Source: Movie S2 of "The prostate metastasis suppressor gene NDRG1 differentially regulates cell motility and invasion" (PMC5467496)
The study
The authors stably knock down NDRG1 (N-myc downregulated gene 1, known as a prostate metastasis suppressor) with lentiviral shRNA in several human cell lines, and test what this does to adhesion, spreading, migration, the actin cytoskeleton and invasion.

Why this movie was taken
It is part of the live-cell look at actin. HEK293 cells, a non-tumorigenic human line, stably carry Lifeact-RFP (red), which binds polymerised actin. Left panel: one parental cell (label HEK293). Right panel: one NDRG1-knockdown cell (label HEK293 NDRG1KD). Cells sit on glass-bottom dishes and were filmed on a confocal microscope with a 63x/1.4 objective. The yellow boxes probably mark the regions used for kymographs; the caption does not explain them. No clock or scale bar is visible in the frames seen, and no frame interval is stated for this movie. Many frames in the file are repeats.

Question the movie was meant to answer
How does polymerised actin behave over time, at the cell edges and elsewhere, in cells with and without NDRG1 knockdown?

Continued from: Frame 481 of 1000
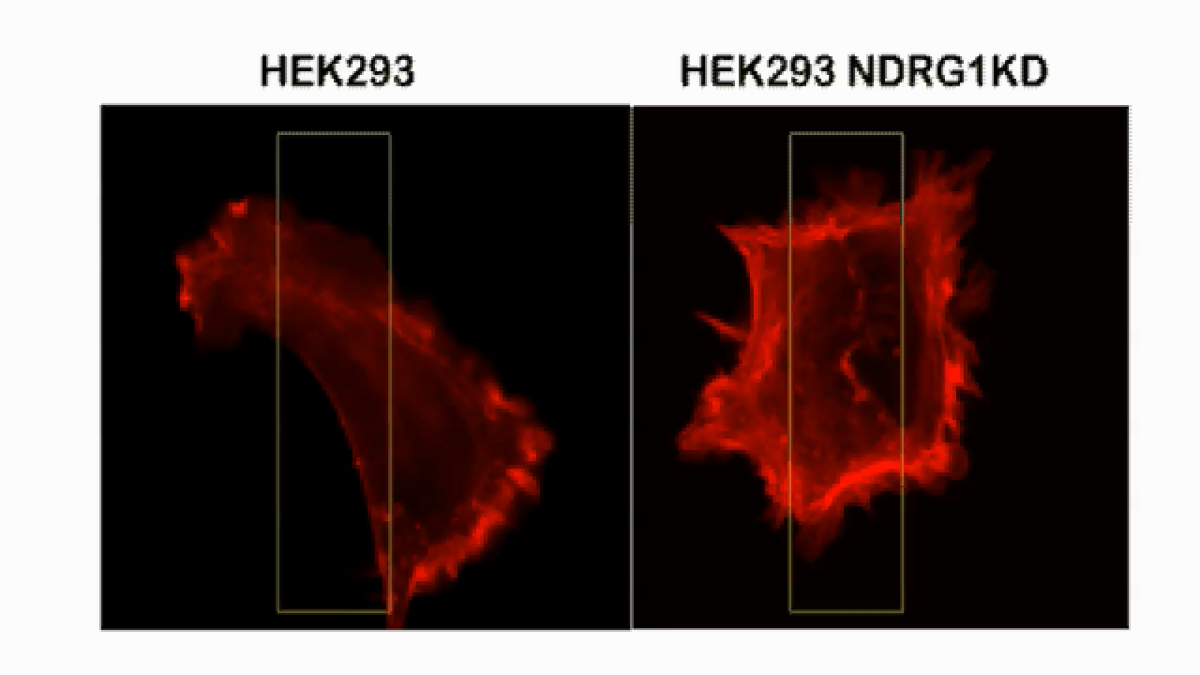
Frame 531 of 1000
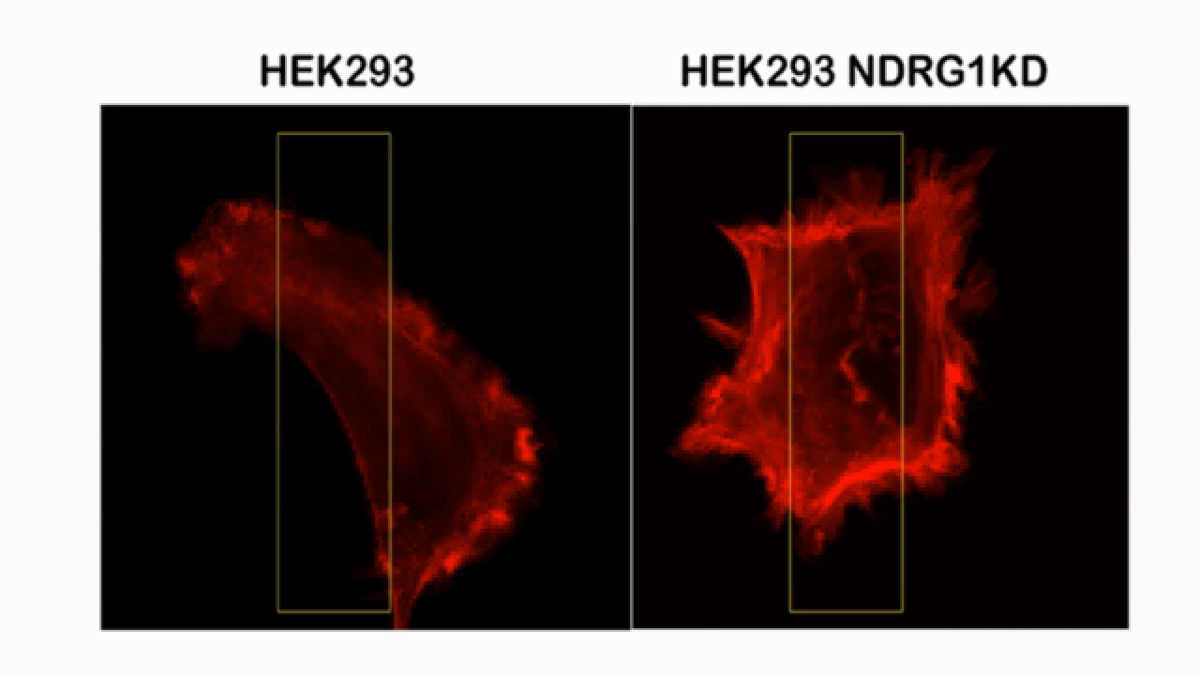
The parental cell's shift toward its broad lobe pauses as the lobe's front stalls and its dense edge actin breaks down. The blunt point holds for one step, then draws back and rounds off. A dim rim now lies just outside the F-actin clump at the tip, and the thick band along the lower flank thins into separate foci. Faster disassembly than assembly, with ruffles flattening, could explain this, although focus may contribute. Behind the shoulder the inner arc tightens into a straight bundle, probably lamellar filaments aligned by myosin, while its continuation behind the front fades.

The left lobe stops retracting. Its strong foci disperse into finer puncta along a fuzzy edge, with no new advance. Beside the tail, the concave edge holds a small corner with thin strands trailing outward, probably retraction fibres, while the tail edges further toward the broad lobe.

The knockdown cell draws one side corner into a longer point, blunts a neighbouring spike and narrows its lower lobe, while its flank fan splays into radial bundles. Its upper bundle dims to a patchy band, but its lower bundle and central structure persist.

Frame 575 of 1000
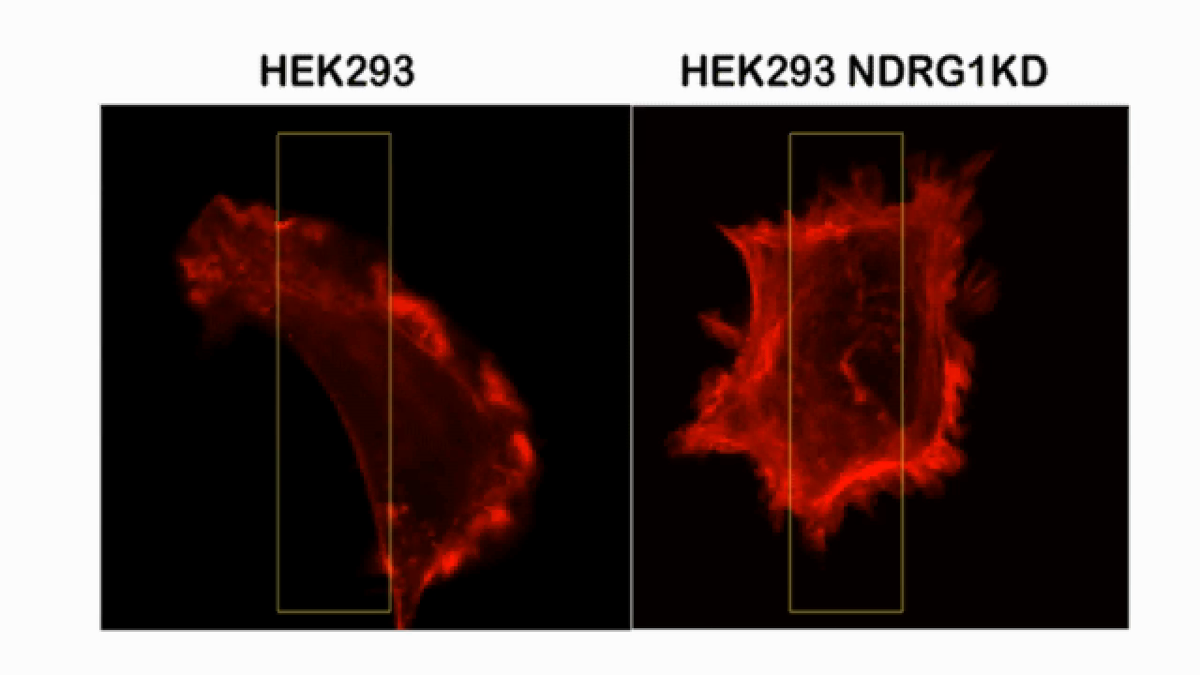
The parental cell rebuilds dense F-actin along the broad lobe's upper shoulder, so the breakdown of its edge actin was local and temporary. In a single step, a thick Lifeact-RFP band forms just outside the straight bundle already lying behind the shoulder, looping around a dimmer gap, with a faint sheet still outside. A second patch thickens nearer the front. Signal over the rest of the cell rises far less, so this is local. Renewed branched assembly folding into a dorsal ruffle is a likely cause. The straight bundle itself persists unchanged, as expected for slower lamellar filaments behind a faster edge. The margin barely advances, so the new actin is probably not driving net protrusion.

The left lobe's fuzzy margin becomes angular, with a pointed upper corner and an irregular F-actin edge, suggesting ruffling or local tension rather than renewed spreading. The concave edge and tail hold.

The knockdown cell remodels its upper fringe into small rounded lobes and spikes, while its flank fan, peripheral bundles and central structure persist.

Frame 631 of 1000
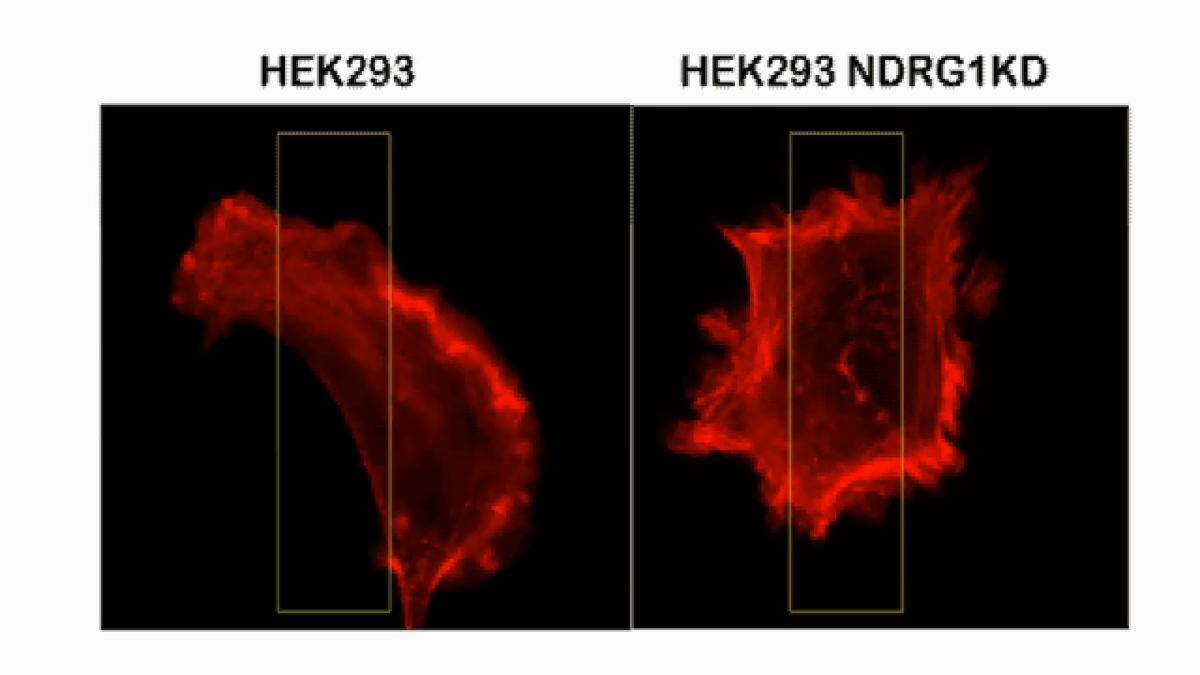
The parental cell reorganises actin across its whole body, not just at the edge. Along the broad lobe's shoulder, the looping F-actin band first compacts and spreads down the margin in clumps, while a thin arc behind it extends around the lobe, probably lamellar filaments bundled by myosin. Then, in one abrupt step, the clumps join into a dense ragged edge, the arc blurs, and long streaks reappear through the brighter cell body. Contraction aligning filaments, new assembly, or a thicker or refocused cell could each contribute, but this recovery makes bleaching alone a poor explanation for the earlier dimming.

In the same step, the margin between the two lobes becomes scalloped, and the left lobe rounds up with a brighter rim, probably through renewed local assembly. Near the tail, small dim lobes push beyond the dense oblique bundle, so protrusion resumes outside a tensed structure.

The knockdown cell blunts a side spike, shortens its corner spikes and reshapes its upper fringe; its peripheral bundles and central structure persist.

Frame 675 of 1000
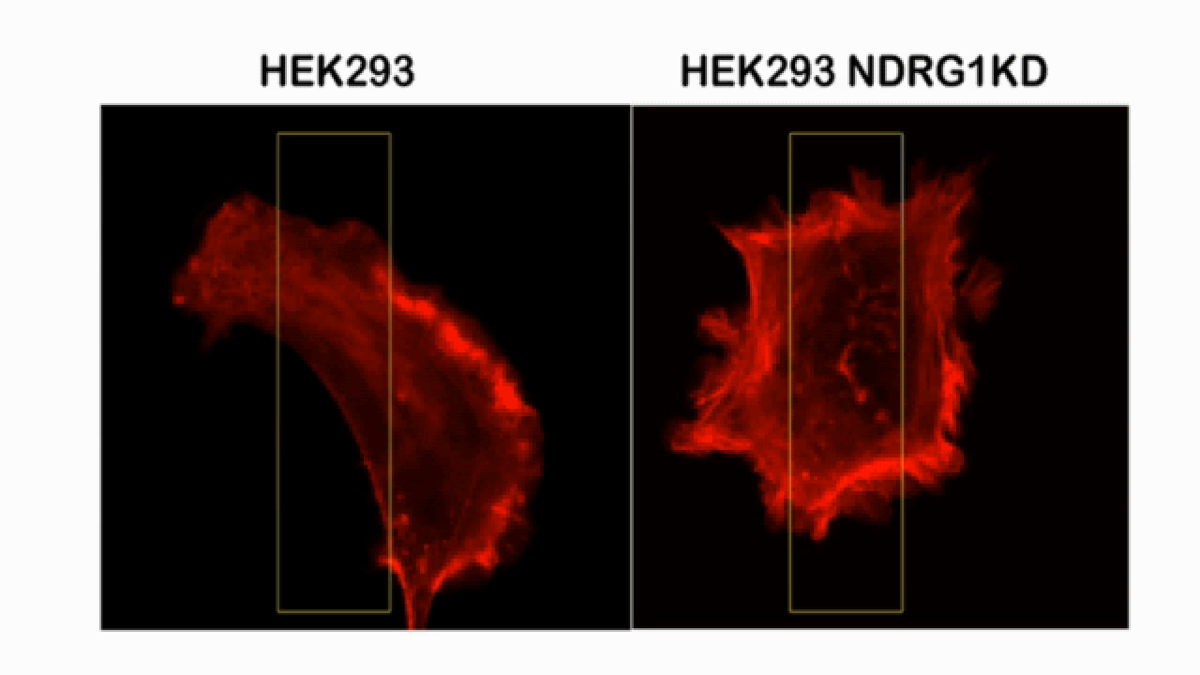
The parental cell concentrates polymerised actin along the broad lobe's shoulder while its opposite end loses edge actin. In essentially one step, the shoulder's ragged Lifeact-RFP band thickens into large clumps with almost no advance, as expected if branched assembly continues while membrane folds into ruffles instead of adhering and spreading. Just below, a dim rim bulges slightly outward, so the small net protrusion again occurs beside the densest actin rather than within it. Near the tail, dense actin shifts from the oblique bundle toward the margin, where the small dim lobes had formed. They have probably filled with filaments or folded back.

The left lobe's bright rim disperses into fine puncta while its outline holds, so its renewed assembly was brief. The body streaks dim but remain visible. Redistribution toward the shoulder is possible, but a focal change could also contribute.

The knockdown cell makes only small changes to its fringe, while its peripheral bundles and central structure persist.

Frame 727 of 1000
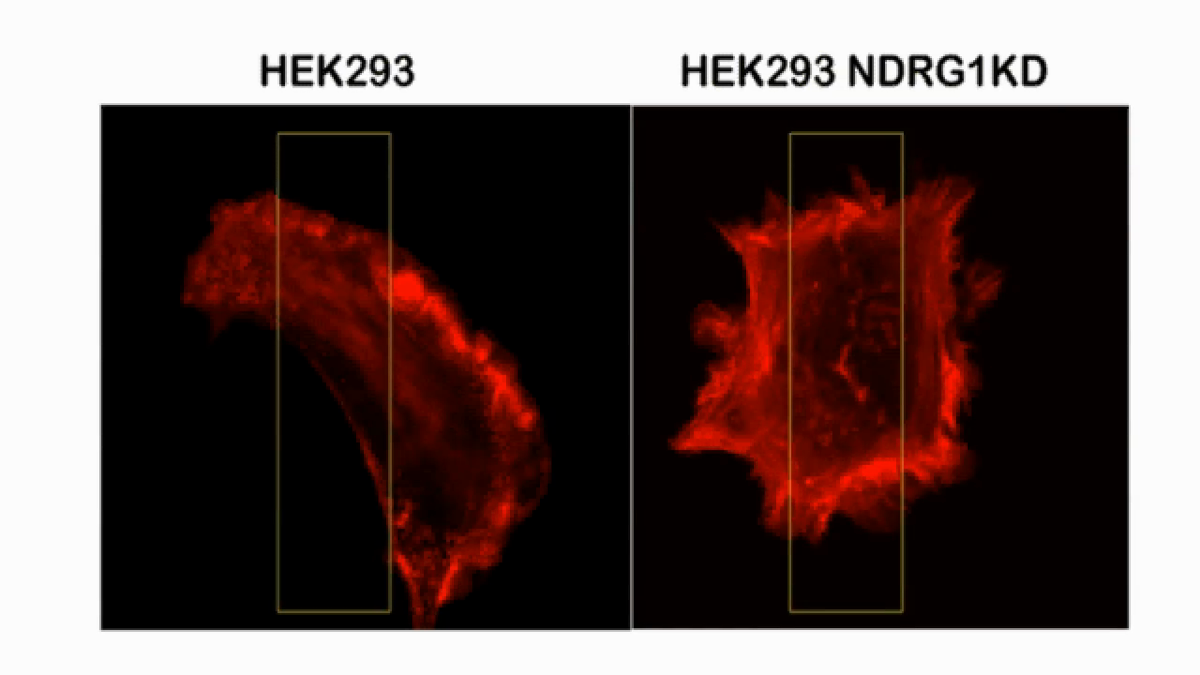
The parental cell shifts its densest F-actin along the broad lobe's shoulder toward the other lobe, while a thinner sheet opens at the front. The large clumps nearest the front thin out and a compact Lifeact-RFP patch builds at the far end of the shoulder, probably as ruffles fold or travel along the margin, although separate assembly and disassembly would look similar. Below, the lobe bulges slightly outward as a widening dim rim, and the radial bundle behind it fades. Again, protrusion lies beside the densest actin.

Between the lobes, a small F-actin loop appears and breaks into clumps as the scalloped edge fills out, suggesting ruffling with slight spreading. The left lobe's tip draws in. At the tail, the dense corner on the concave side is lost and the tail shifts toward the broad lobe, probably through local adhesion release.

The knockdown cell shortens its corner fan and extends a dim lobe beyond its lower bundle. The short rods beside its central structure become nested arcs while the structure itself shortens slightly, so this central actin is being reorganised and not merely held. Its peripheral bundles persist.

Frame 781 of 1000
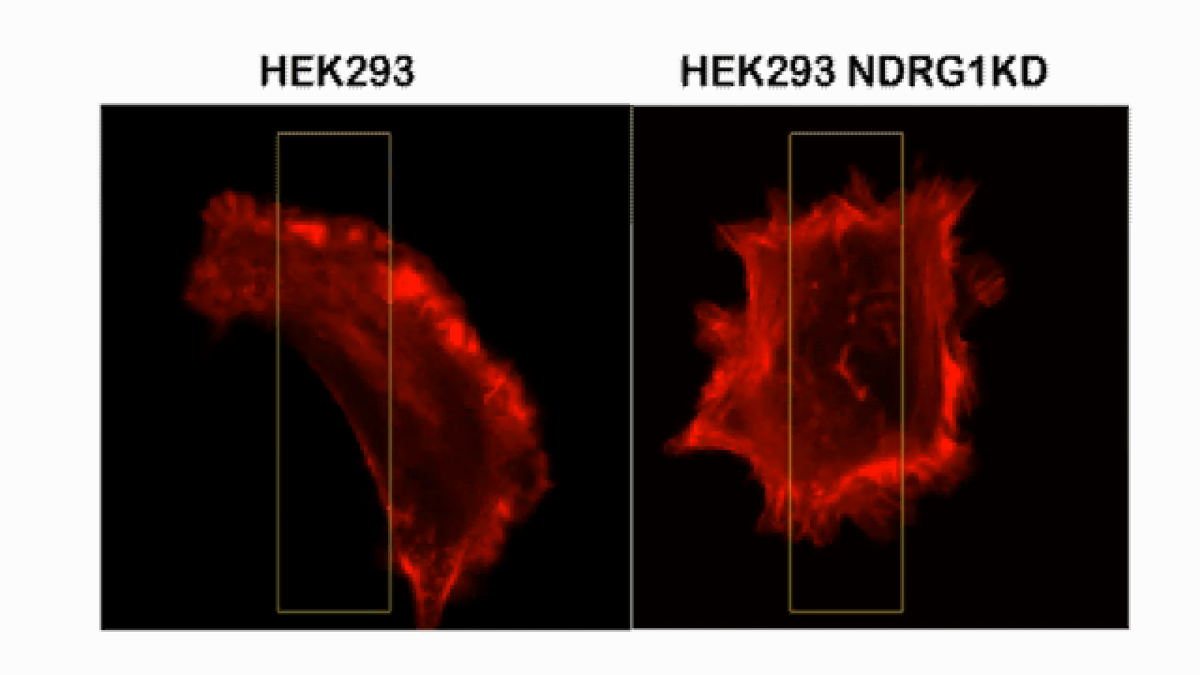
The parental cell breaks down and rebuilds its edge actin while spreading ruffling along the margin toward the other lobe. In the first step Lifeact-RFP dims across the whole cell and the shoulder's clumps shrink, but a new focus appears on the margin between the lobes. Because this focus brightens against the general loss, local assembly or folding is likely there, while the uniform dimming may be partly focal. In the second step the focus becomes a clumped band, the shoulder regains dense patches, and the left lobe's upper corner sprouts small, jagged projections. Renewed branched assembly in ruffles would explain this.

Meanwhile, the broad lobe's front loses its dim rim and turns angular with F-actin at its edge, so that thin sheet has probably retracted or folded. The tail stays drawn thin, with bundles converging into it.

The knockdown cell spreads below its lower bundle: the single dim lobe becomes broad, spiky fans that reach slightly further out. The bundle's dense core thins as they grow, so filaments there may be loosening or feeding the fans. The flank fan rounds up, and the shortened central structure persists.

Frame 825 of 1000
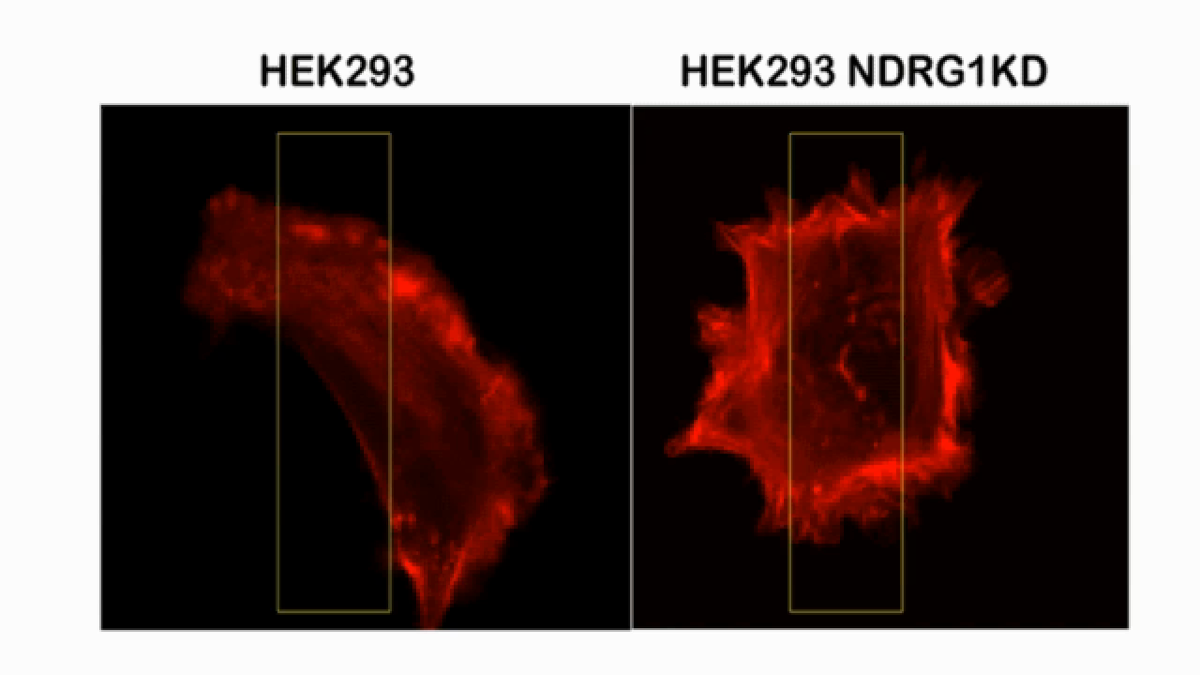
The parental cell loses edge F-actin again without changing its footprint. In a single step, Lifeact-RFP falls by about a fifth along the shoulder but by less than a tenth through the cell body, and the clumped bands along the shoulder and between the lobes shrink. Ruffles flattening and their branched filaments disassembling would explain this bias toward the edge. However, the body streaks and left lobe dim too, so a small focal shift probably contributes. The left lobe's jagged corner projections dim but keep their form, so there the loss is more of signal than of structure. The densest shoulder focus stays in place, and the angular front neither advances nor clearly retracts, so adhesions probably still hold the margin while the actin above or behind it changes.

Near the tail, several puncta stay distinct or become clearer as the surroundings dim. They could be local actin assemblies or bundle ends entering focus; this marker cannot separate them. The converging tail bundles and taut concave edge persist.

The knockdown cell rounds the tip of its lower pointed corner and slightly enlarges its small side lobe. Its peripheral bundles and central structure hold.

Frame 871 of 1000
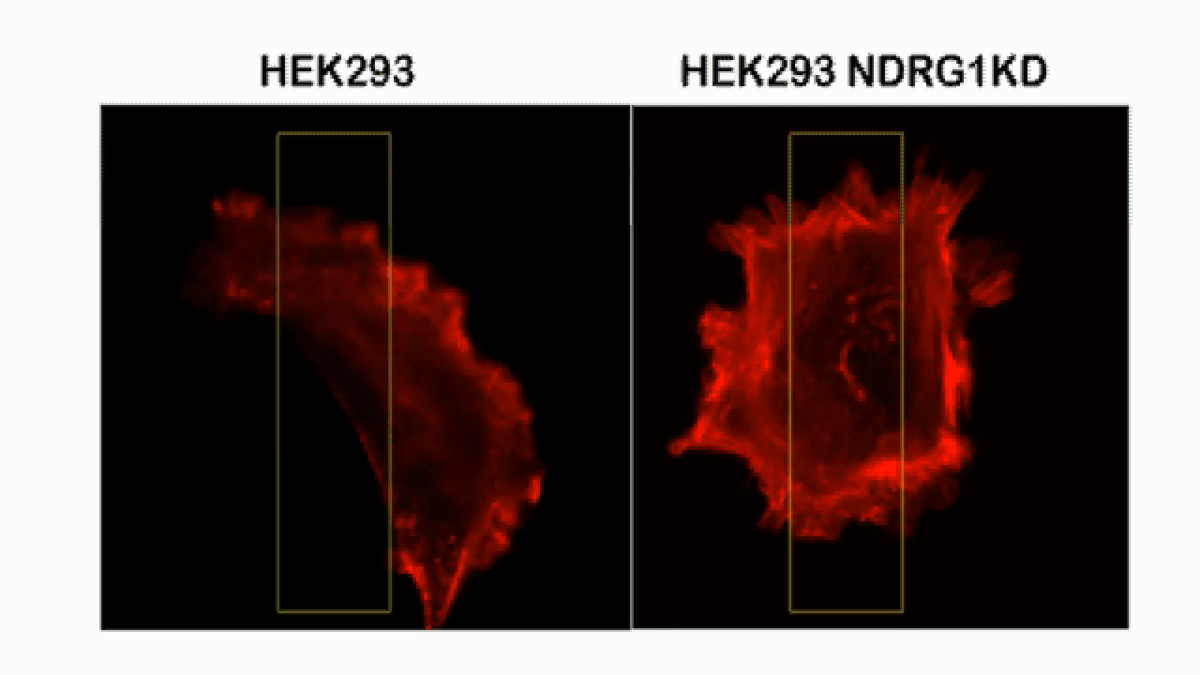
The parental cell replaces its broad shoulder clumps with many small F-actin foci spaced along the margin, without net advance. Over successive steps, the densest shoulder patch shrinks and the edge becomes scalloped, while a compact new focus appears at the blunt front and smaller ones toward the tail. These foci intensify as the cell body and left lobe keep dimming, so loss of focus or bleaching alone cannot explain the pattern. Short-lived branched assembly in small ruffles or folds is likely, with the notches between them held by adhesions or drawn back. The front itself retreats slightly, so this assembly is not spreading the lobe.

Beside the tail, the oblique bundle sharpens, consistent with tension, while the taut concave edge persists but dims. The left lobe fades except for foci at its upper corner and lower side.

The knockdown cell begins to take apart a stable part of its frame: one half of its lower bundle dims and frays into a meshwork reaching the margin, while the other half and the central structure persist. Lost tension or bundle disassembly could do this. One upper corner frays into spikes, and the rounded flank lobe becomes a spiky, actin-rich fan.

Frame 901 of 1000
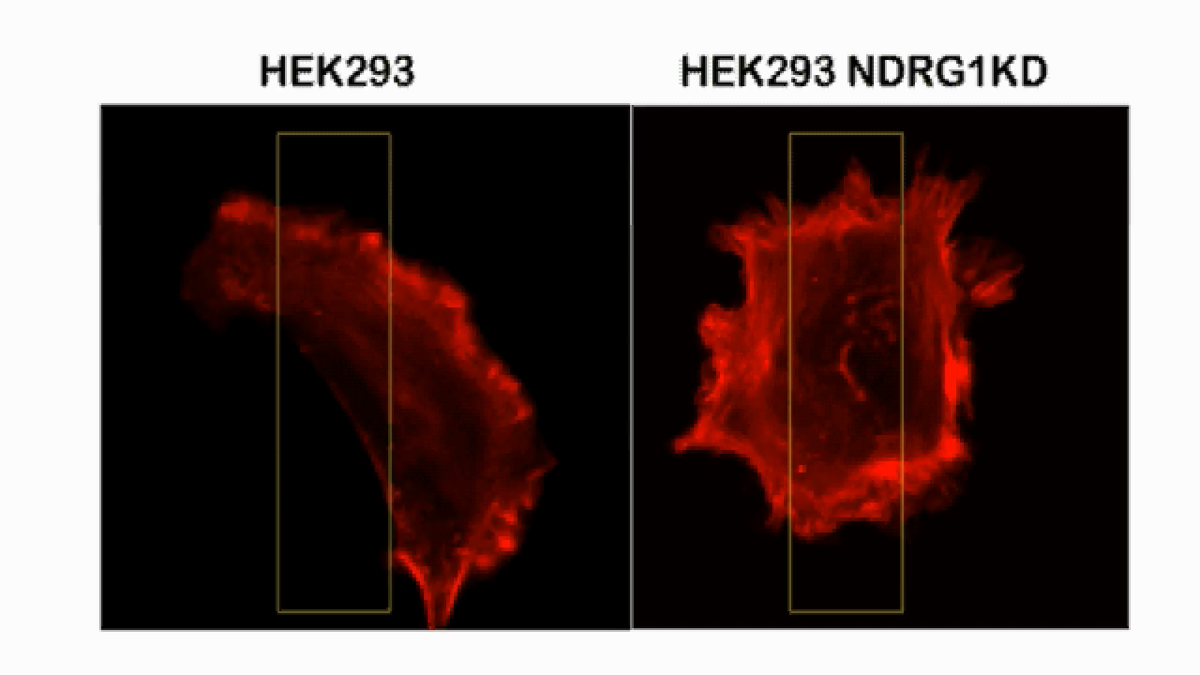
The parental cell extends a narrow point from its broad front while edge F-actin builds up on either side of it. In the first step, the compact focus at the front weakens and a faint tip emerges beside it. In the last step, this tip lengthens as the foci nearer the tail strengthen and the shoulder's scalloped clumps merge into a smoother band. The dim point is probably a small protrusion of bundled filaments, though a membrane fold held by an adhesion could look similar. Protrusion again occurs beside the densest actin rather than within it.

The left lobe also recovers: a dense patch forms at its upper corner and its dim outer margin rounds and fills, probably through renewed branched assembly. Body streaks return as puncta near the tail fade, so focus may contribute, but bleaching alone cannot explain the earlier dimming. The tail's converging bundles sharpen, consistent with tension.

The knockdown cell extends its flank fan further as more distinct spikes and slightly shortens its lower pointed corner. Its lower bundle stays frayed, while the other bundles and the central structure persist.

